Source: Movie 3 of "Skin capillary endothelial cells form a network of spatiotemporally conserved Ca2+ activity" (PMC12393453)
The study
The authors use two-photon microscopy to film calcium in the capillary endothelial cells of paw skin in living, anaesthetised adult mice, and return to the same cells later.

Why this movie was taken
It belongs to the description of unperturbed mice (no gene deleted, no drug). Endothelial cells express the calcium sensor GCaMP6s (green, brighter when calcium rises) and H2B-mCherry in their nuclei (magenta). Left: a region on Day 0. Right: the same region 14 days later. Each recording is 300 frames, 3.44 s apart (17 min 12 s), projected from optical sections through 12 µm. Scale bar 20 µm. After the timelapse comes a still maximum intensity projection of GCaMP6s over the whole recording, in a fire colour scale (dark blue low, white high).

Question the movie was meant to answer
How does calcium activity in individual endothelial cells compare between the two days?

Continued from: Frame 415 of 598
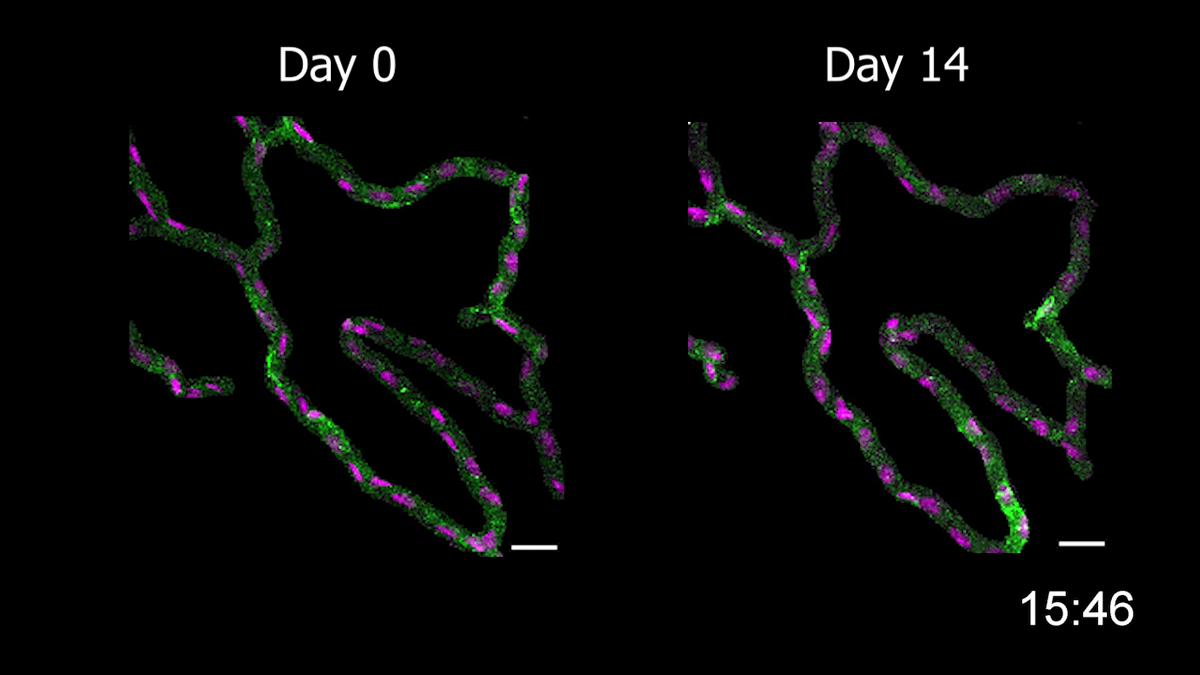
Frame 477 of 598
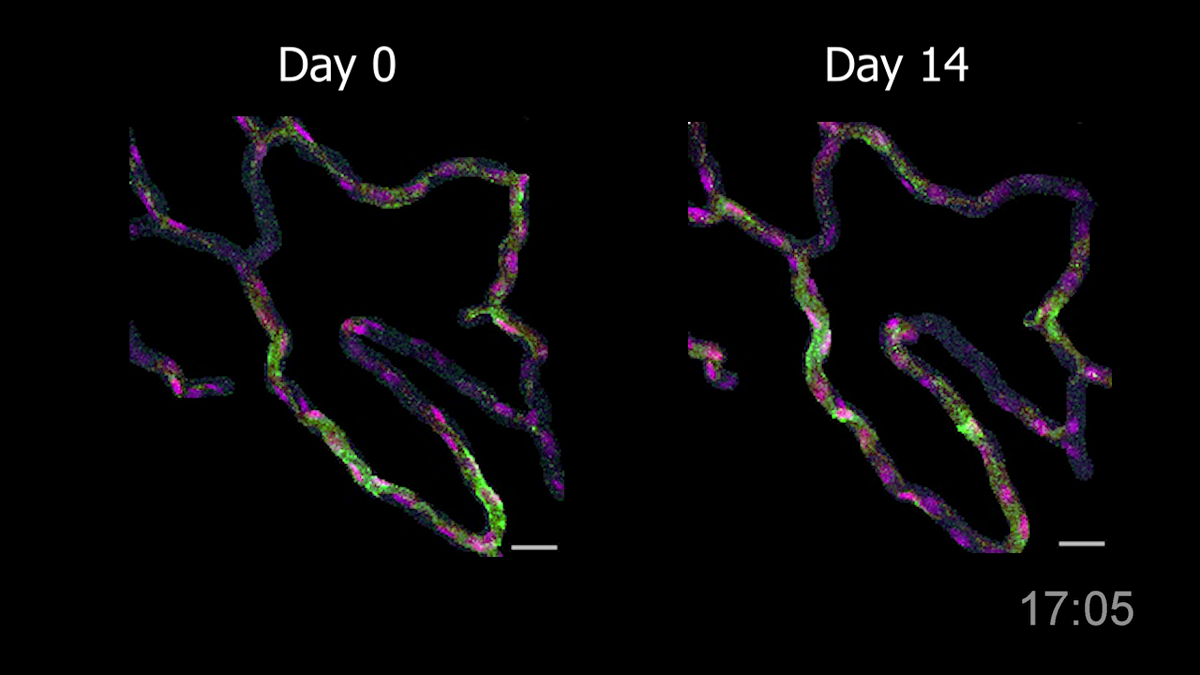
A strong calcium rise spreads between endothelial cells on Day 0 as the recordings end. While the outer-limb stretch is moderately active, a cell just past the bend on the inner limb lights at 16:34, its neighbours by 16:37, and the mid-inner-limb cells by 16:41 to 16:44, about 5 µm/s. The signal stops sharply at the next, quieter cells and clears from the mid-limb end first, so by 17:05 only the cells nearer the bend stay bright. This order fits cell-to-cell passage through gap junctions or released ATP. In cultured chains of endothelial cells, touch-evoked waves ran at about 17 µm/s [PMC3531288]. The Day 0 mid-inner limb can therefore respond strongly, though it does so less often.

On Day 14 the bend fades by 16:10 as high outer-limb cells light. Their activity shifts to an adjoining cell nearer the junction by 16:34, and the mid-inner-limb and kink cells fire at 17:05. The hairpin's other limb is not wholly silent: its end near the junction fires around 16:27 to 16:34. Low activity probably reflects a high threshold or weak stimulus rather than inability to signal.

After 17:05 the recording dissolves into the projection, so those changes are not calcium responses.

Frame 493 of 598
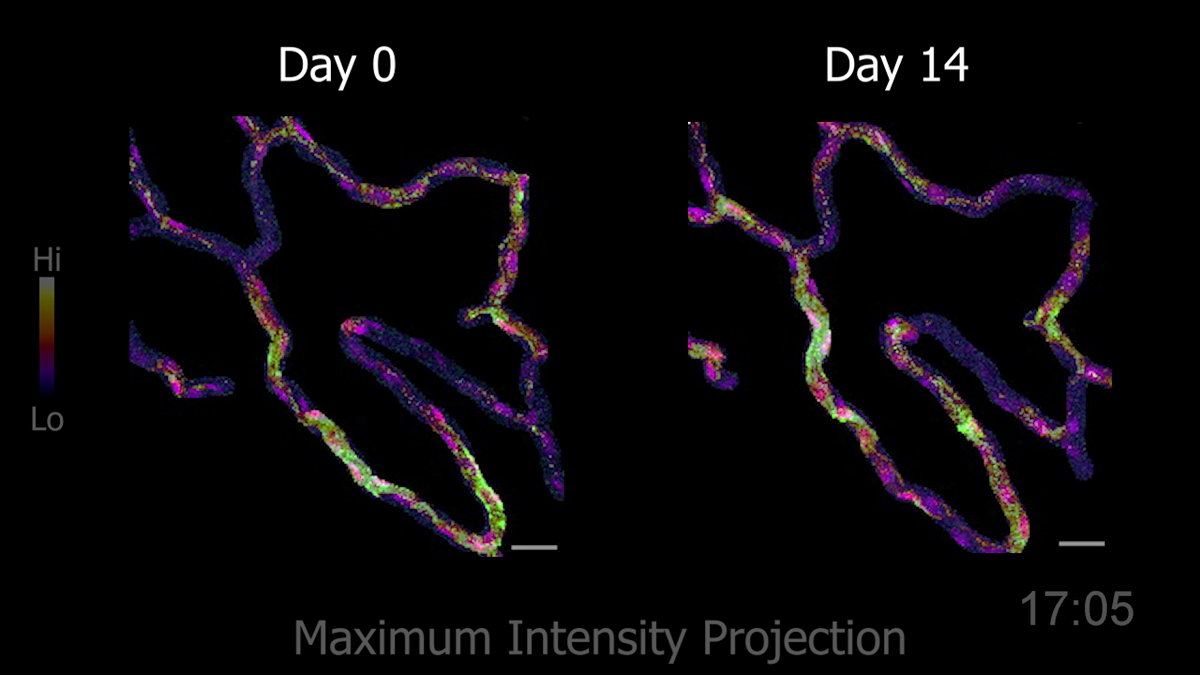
No new calcium activity can be read here: the clock stays at 17:05 while the recording dissolves into the projection, so the gradual shift in signal along the vessels is not a cellular response. More than half of what is shown still comes from the last live frame.

The projection keeps each place's peak, so one strong transient can look like many, and neither firing rate nor duration can be recovered. It is a sensitive test of silence, though, because even a single strong event would show. The lower side branch and much of the hairpin's other limb are still low on both days, suggesting that cells there rarely or never reached high calcium, although weak GCaMP6s expression could contribute. The last live frame and H2B-mCherry nuclei still show through, so comparing peak levels between days must wait for the completed map.

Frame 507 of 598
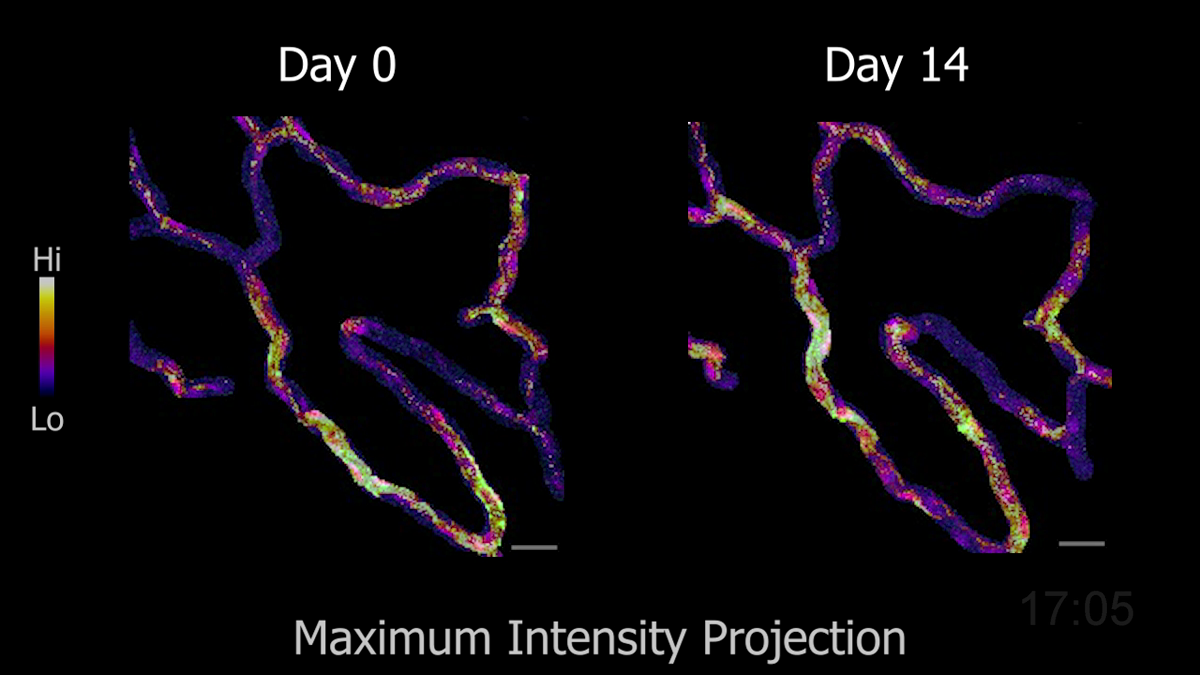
Capillary endothelial cells keep a broad pattern of active and quiet places over two weeks, but the strongest responders change. No new firing occurs here; the projection of each place's peak GCaMP6s signal is a little over half in, and the last live frame supplies the rest, so small differences are unreliable. On both days the outer limb, bend and kink contain cells that reached high calcium, while the lower side branch and most of the hairpin's other limb stayed low. The highest peaks lie in the outer-limb stretch near the bend on Day 0, but in the high outer-limb cells on Day 14, where the mid-inner limb also looks brighter. That last difference overstates the cells' behaviour, since the Day 0 mid-inner limb also rose strongly, but briefly, late in the recording.

Preservation has exceptions: the capillary corner above the kink peaks high on Day 0 but low on Day 14. Stable differences in receptors or stores could set which cells tend to fire, with local stimuli changing how strongly. Cell movement or sensor expression could contribute, and at the corner so could imaging depth, because the H2B-mCherry nuclei are also dimmer there on Day 14.

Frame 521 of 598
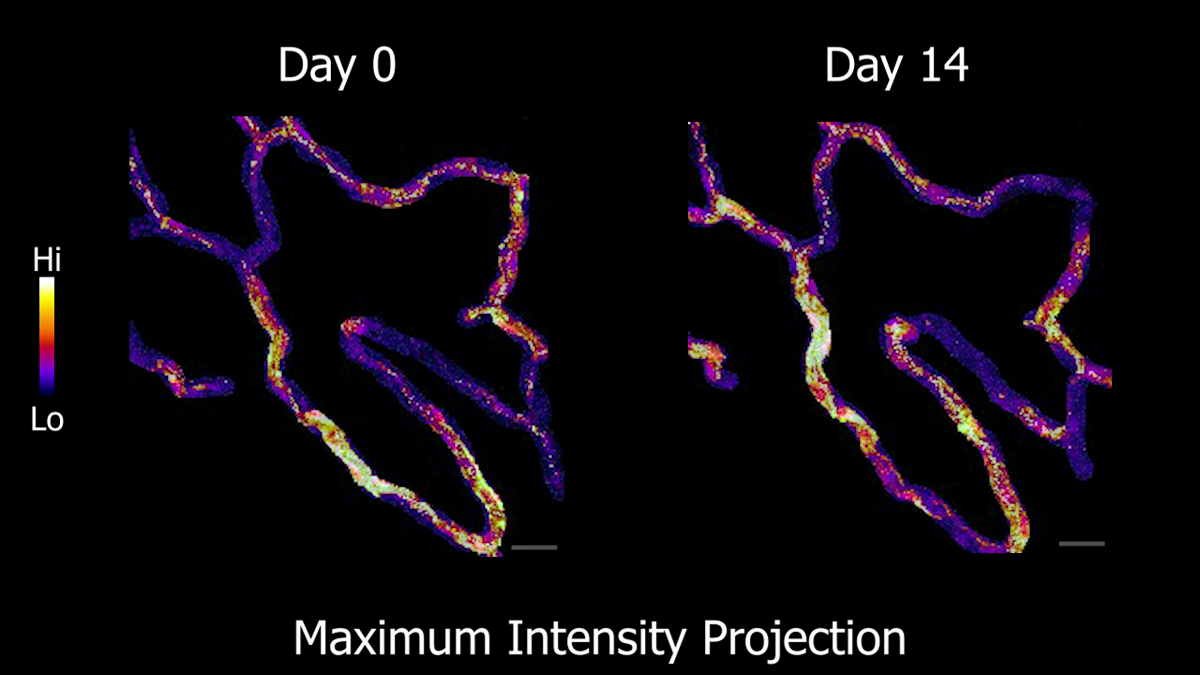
The endothelial cells show no new activity here; the peak-GCaMP6s map is about seven-tenths in and the last live frame is still fading. The main day-to-day differences sharpen as it fades, so they are not just traces of that frame.

High- and low-peaking cells adjoin on the same tube. On Day 0, a short low segment separates the outer-limb stretch from the cells above it. On Day 14, the lower side branch stays low although it meets the strongly active outer limb at the junction. High calcium therefore does not spread freely across every border, even though some rises did pass between neighbours. Some pairs probably couple weakly or have high release thresholds, though uneven sensor expression could sharpen these borders.

The cells beyond that junction, along the arm away from the side branch, add another exception to preservation: they peak much higher on Day 14. So does the upper side branch, more modestly, since it fired several times on Day 14 and never clearly on Day 0. The low lower side branch suggests that quietness lasts, but two sessions cannot show what happened between them.

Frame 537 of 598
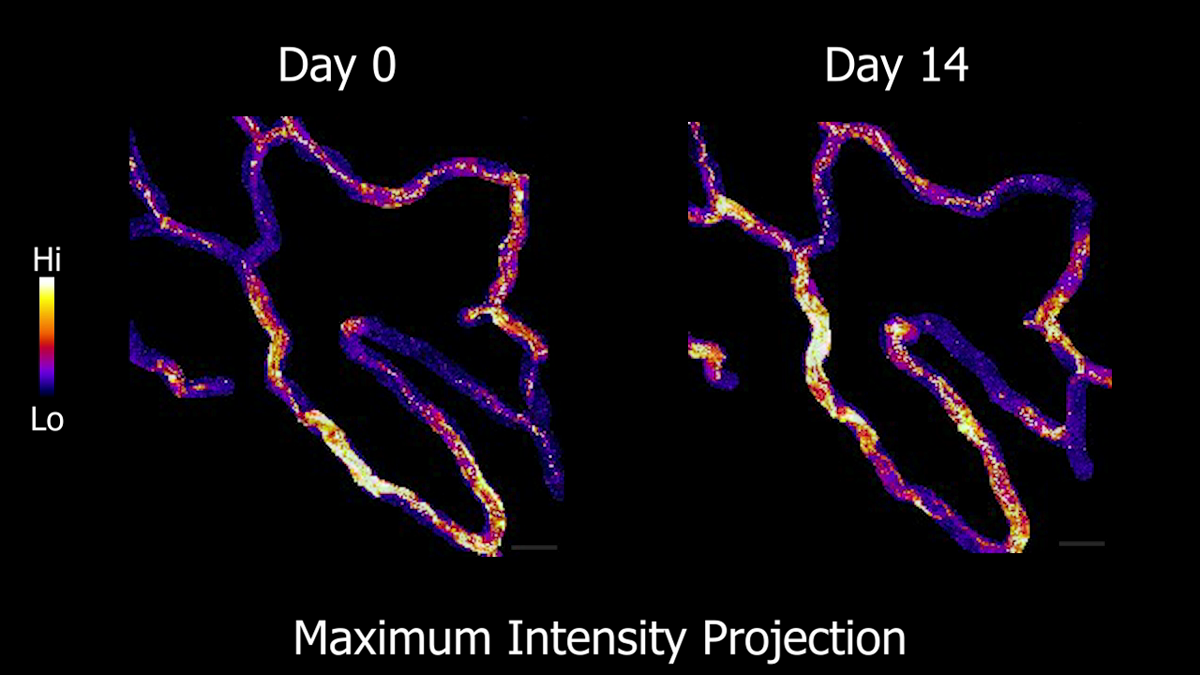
The endothelial cells show no new activity in this interval: the map keeps the same high and low places on both days while the last trace of the live frame, now about a seventh of the signal, keeps clearing and still tints the brightest cells. The day-to-day differences survive its near removal, so they belong to the peak GCaMP6s signal itself.

The quiet lower side branch and most of the hairpin's other limb still give a dim signal that outlines the tube on both days. Those cells therefore probably carry some sensor and simply stayed near resting calcium, although noise or autofluorescence picked up by a maximum projection could contribute. The nuclei in the hairpin's other limb are also dim on both days, so part of that limb may lie toward the edge of the imaged depth. Isolated bright points inside these quiet stretches should not be counted as cell-wide transients.

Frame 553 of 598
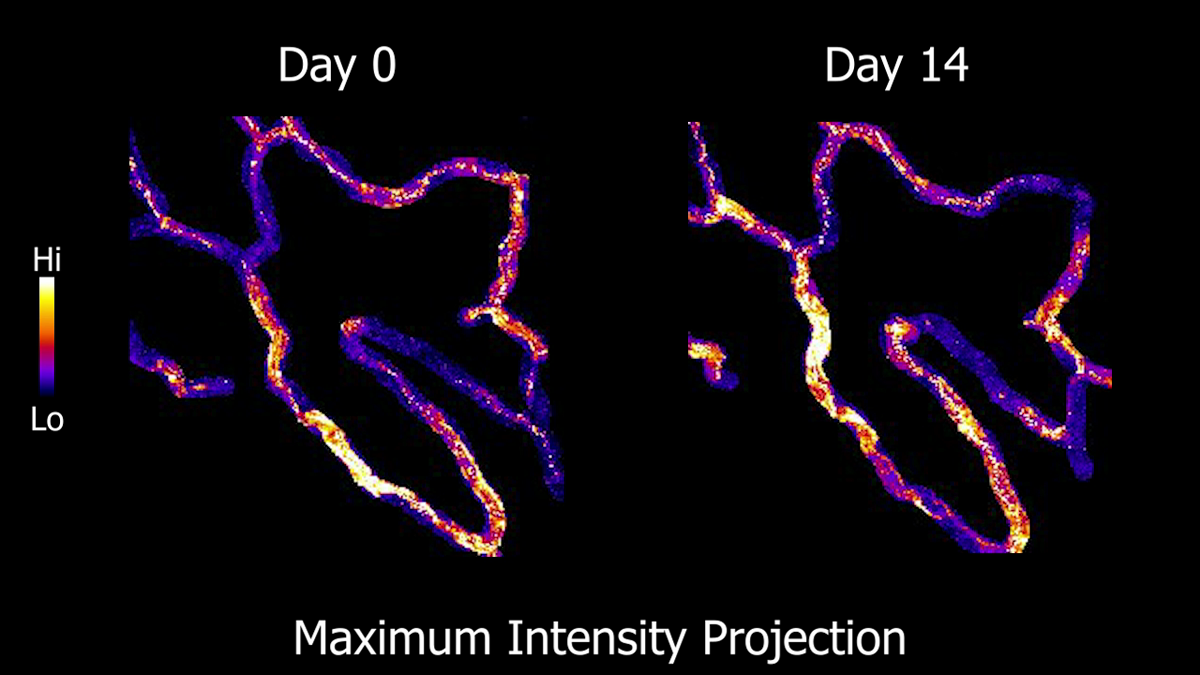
The endothelial cells do nothing new here: the peak-GCaMP6s map is a still, now free of the live image, so it adds no evidence about timing.

The cell at the hairpin's inner tip stands out from its quieter neighbours in the other limb on both days and reaches a similar peak each time; on Day 14 the high patch extends farther into the inner limb. The map also sharpens one exception: the outer-limb cells just before the bend peak high on Day 0 but low on Day 14, while cells on the bend's inner-limb side remain high on both. The Day 14 low patch therefore has a fairly sharp edge, as expected if responsiveness is set cell by cell.

A plausible reading is a lasting bias in which cells tend to signal, probably from receptor, store or channel differences, with the strength of each response varying. A small shift of cells along the tube could mimic some exceptions, although the two activity patterns line up best with no shift. Peaks cannot test whether firing rates persist.

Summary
Capillary endothelial cells raise and clear cytosolic calcium without imposed stimulation, probably through store release, calcium entry and pumping. On both days, most rises lasted about 3 to 10 s and recurred while neighbours often stayed quiet. On Day 0, the outer-limb stretch was recruited stepwise from the bend between 00:20 and 00:44, stayed raised until about 03:02, was dim by 03:50, then fired again around 04:11, 05:16, 07:03 to 07:47, 08:29, 10:26 to 11:03 and 16:00. At 16:34 a rise started just past the bend and spread up the inner limb in about 10 s, at roughly 5 µm/s. On Day 14, high outer-limb cells took turns with a neighbour between 09:34 and 10:26. From 12:29 a strong elevation spread both ways from one cell of their group, lasted past 13:59, shrank to one main cell by 14:54 and was quiet by 15:18. The kink, bend, tip and outer limb signalled on both days without matching timing.

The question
The movie answers partly: which cells are active is largely kept, while how much they fire is not. Along the hairpin loop, active or quiet status agrees at about 75 to 87% of positions, depending on the cut-off, against 47 to 63% expected if the patterns are misaligned. The size of the largest rise correlates between days (rank correlation 0.67), best with no shift along the tube (live frames to 17:05). The middle of the hairpin's other limb was silent in both recordings, though part of it may lie at the edge of focus. Time spent active changed: the outer-limb stretch was raised for about 39% of Day 0 but 10% of Day 14, the high outer-limb cells for 20% and 44%, and the mid-inner limb for 9% and 28%. The corner above the kink was high only on Day 0, where depth may contribute; the upper side branch fired only on Day 14. Nuclear positions make cell matching plausible but unproven, and one region filmed twice shows neither the days between nor how general this is.

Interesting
1. Neighbouring cells differ sharply, yet some rises cross borders. The Day 0 rises at 00:20 and 16:34 passed between cells but stopped at quiet segments, and the high Day 14 outer-limb cells meet a low lower side branch. This could mean patchy coupling or different release thresholds. I am confident of the borders and the order, unsure of the cause. Uncaging IP3 in one cell, with and without gap-junction block, and measuring sensor expression would test it. In the same study's movie of mice with the gap-junction protein Cx43 deleted, many cells stay strongly lit for minutes, so Cx43 matters for ending or limiting calcium signals, though that alone does not show how waves pass.

2. The same cells produce short transients and minutes-long elevations. The long mode may need calcium entry. I am confident of the two modes, moderately of the entry; the brightest signal is clipped, so a plateau could hide fast repeats. In intact arteries, activating the TRPV4 entry channel gave slow persistent rises followed by waves within and between cells [PMC6692577]. Blocking store-operated or mechanosensitive channels should shorten the elevations while sparing some transients.

3. The Day 14 group elevation grew outward from one cell over half a minute and ended from its edges inward. A signal passed between neighbours could start it while each cell's clearance ends it. Confidence is moderate for the order and low for the cause, because this is one event. Faster imaging with simultaneous tracking of blood flow or nearby immune cells could test whether a local trigger precedes it.

